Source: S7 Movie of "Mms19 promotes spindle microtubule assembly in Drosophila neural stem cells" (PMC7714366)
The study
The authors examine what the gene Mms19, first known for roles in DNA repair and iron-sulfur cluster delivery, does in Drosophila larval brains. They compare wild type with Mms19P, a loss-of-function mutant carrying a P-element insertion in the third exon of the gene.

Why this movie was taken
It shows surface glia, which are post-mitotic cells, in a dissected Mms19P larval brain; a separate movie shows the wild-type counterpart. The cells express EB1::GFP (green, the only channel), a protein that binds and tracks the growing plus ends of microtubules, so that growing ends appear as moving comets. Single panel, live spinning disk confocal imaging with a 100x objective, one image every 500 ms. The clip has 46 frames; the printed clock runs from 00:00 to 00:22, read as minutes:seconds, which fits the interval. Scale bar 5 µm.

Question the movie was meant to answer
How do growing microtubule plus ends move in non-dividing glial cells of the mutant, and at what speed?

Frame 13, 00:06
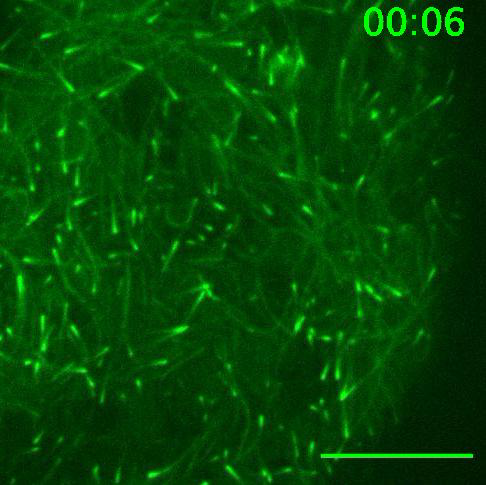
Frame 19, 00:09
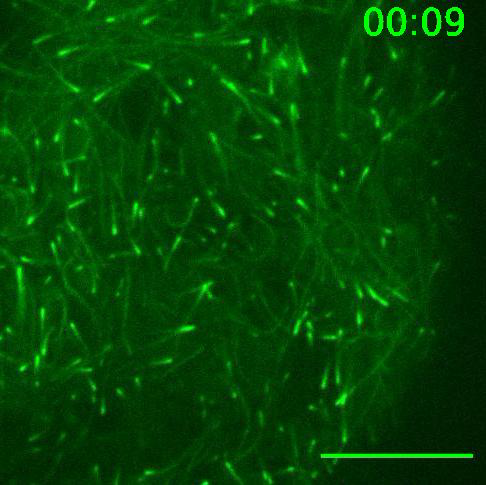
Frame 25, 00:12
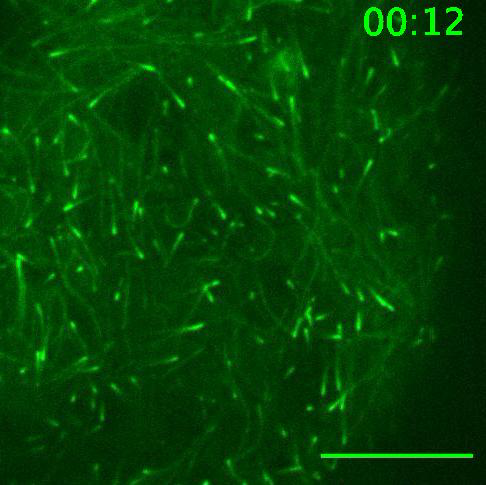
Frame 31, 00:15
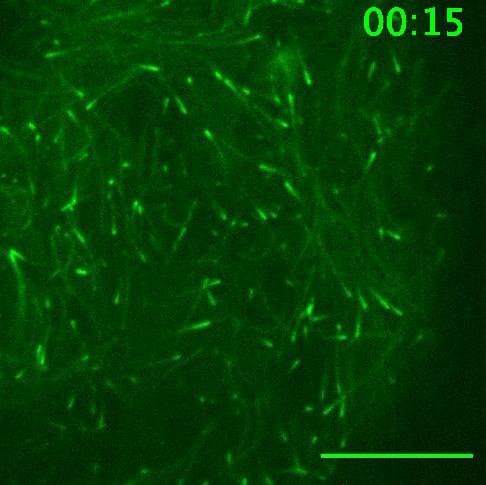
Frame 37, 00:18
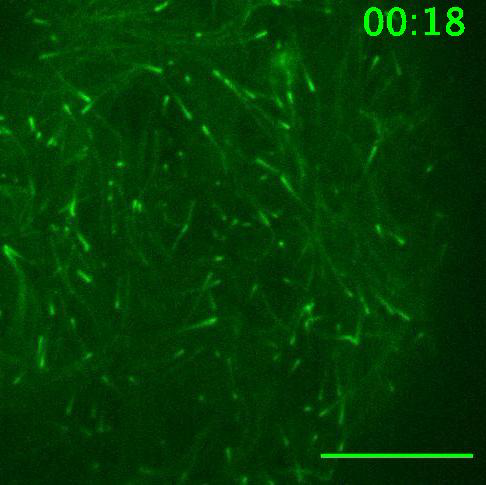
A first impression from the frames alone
A growing end meets a transverse microtubule, turns along it, and its shaft bows into an arc. The long comet first grows fairly straight, at roughly 0.1 µm/s by eye, among the fastest in the field. It reaches the transverse comet at about frames 19-21. The two signals then share a bright apex, which keeps advancing in the transverse end's direction at very roughly 0.06 µm/s, while the once-straight shaft becomes clearly bowed by about frames 31-37. The notes describe ends stalling at or crossing other microtubules, but not this outcome: a steep encounter followed by joint movement and bending of the lattice. It could be crosslinker-mediated zippering or tip capture by a neighbour's growing end (for example EB1 with a motor or a spectraplakin), which would align a non-centrosomal array. Guided growth of one tip should leave the older shaft in place, so the bowing hints at a pulling or pushing force. Capture and force are inference.

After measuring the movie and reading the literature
Two growing microtubule ends merge and one swings sideways
In one event in a mutant fly glial cell, two growing microtubule ends meet at a steep angle and then advance together, while the newest stretch of one swings sideways and comes to rest along a curved fibre that was already visible.

Limits first. This is one event in one cell of one movie. My search for more such events missed the known one, so how often it happens, and whether wild type differs, are untested. One plane and one colour cannot prove that the two ends touch, or identify a crosslinker, motor or force.

What is seen. At the left edge of the mutant glial field a long EB1 comet climbs at about 1.3 pixels per frame, fast for this clip. A slower comet creeps in from the right, about 70 degrees to it (inference from headings). Around frames 22-24 they fuse into one bright apex, which moves up and left at roughly 1 pixel per frame to the end. There is no drift or repeated frame. The reader's observation holds.

What the reader missed. The curve that the shaft finally adopts was already there as a faint line before either tip arrived, matching to about one pixel. So the arc is largely the shape of an older microtubule or bundle.

What still moves. The new distal stretch first lay 5-7 pixels to the right of that line, then swung onto it: row 258 by frame 34, row 255 by about frame 40. A simulated static shaft that merely faded would have stayed near 4 and 8 pixels off in those rows. The older shaft stays within about 2 pixels.

Meaning. Two accounts compete. Zippering onto the old line fits the late shape best (0.75 pixels, against 1.32 and 2.06 for a dragged beam or rod). But in frames 28-32 a rod pulled by the apex fits slightly better (1.38 against 1.65), and lower rows overshoot the old line to the left, as a pull would cause. Drag followed by zippering fits everything, but these data cannot separate the two. I put zippering at about 50%, drag at 33%.

Context. The paper uses these cells only for comet speed and excludes merging particles. Fig 4E appears to show this field but only the first 10 seconds, ending before fusion. The nearest work opened, PMC7394546, reports comets guided along existing microtubules in fly neurons and describes buckling in purified systems. What is left as new is the glial setting, a growing end as partner, and the sweep itself. That is a new case of a known kind. Guided growth was not evident field-wide in this movie, though it was in wild type. Micrometre values are unsafe because the bars and the plotted speeds disagree.

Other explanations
1. Drag or capture by the transverse growing end, the shaft settling on the older arc later: about 33%. For: mid-phase fit and leftward overshoot, tips together for about 16 frames, apex faster after fusion. Against: the late shape follows the arc, not a dragged rod or beam. A mixture, drag first and zippering later, fits all the data and is not separable here.
2. Projection of ends at different depths with unrelated motion: about 10%. Against: shared path and speed after fusion. No z data.
3. Guided growth only, segments fixed where laid: about 5%. It explains why the bow's shape pre-exists, but fails the fading control at rows 255 and 258.
4. Drift, focus or bleaching: about 2%. Registration flat, rows 290-300 steady. Mean brightness falls from 69 to 52, but that cannot make a local sweep.

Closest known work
Nearest, opened: PMC7394546. EB1 comets in fly sensory neurons turn and are guided along existing microtubules, dependent on kinesin-2; it describes in vitro work (Doodhi 2014, Chen 2014; not opened) in which a growing microtubule buckles so its tip stays on a rail. Same: turning on encounter, bending. Left as new: surface glia in a brain, a partner that is itself a growing end, and the recorded sweep of a new shaft onto an older curved line, in one event.
PMC4715342 (opened): plant microtubules bundle at contact below about 40 degrees and cross or depolymerise when steeper. Differs: about 70 degrees to the transverse comet here.
PMC8284659 (opened): Eb1 with Shot guides ends into parallel bundles in fly axons; no single encounter of this kind in the passages read.
PMC5940173 (abstract only): kinesin-2 steering at dendrite branch points.

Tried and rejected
General guided growth: faint signal lay ahead of comets in WT (+1.6 on path, about -1.3 beside it, 149 paths) but not in the mutant (-0.6 on path, near its surroundings, 95 paths). So guidance along older tracks is not shown as a rule in S7, which counts against generalising.
Sweep census: failed its positive control; an earlier version crashed. Discarded.
Fading control: discriminates only rows 255 and 258.
Speed: the long comet at about 0.08 um/s by the bar is near the top of this movie (directed median 0.046; 95th percentile of all tracks 0.077).
Scale: bars give 0.030 um/px here, 0.033 in S6 and 0.067 in S4 for the same stated 100x objective and camera. My directed medians (0.046 mutant, 0.057 WT) are about four times below Fig 4F (about 0.19 and 0.26, read by eye). The cause is unresolved (bar, export or selection of tracks), so pixels are used and no force is claimed.

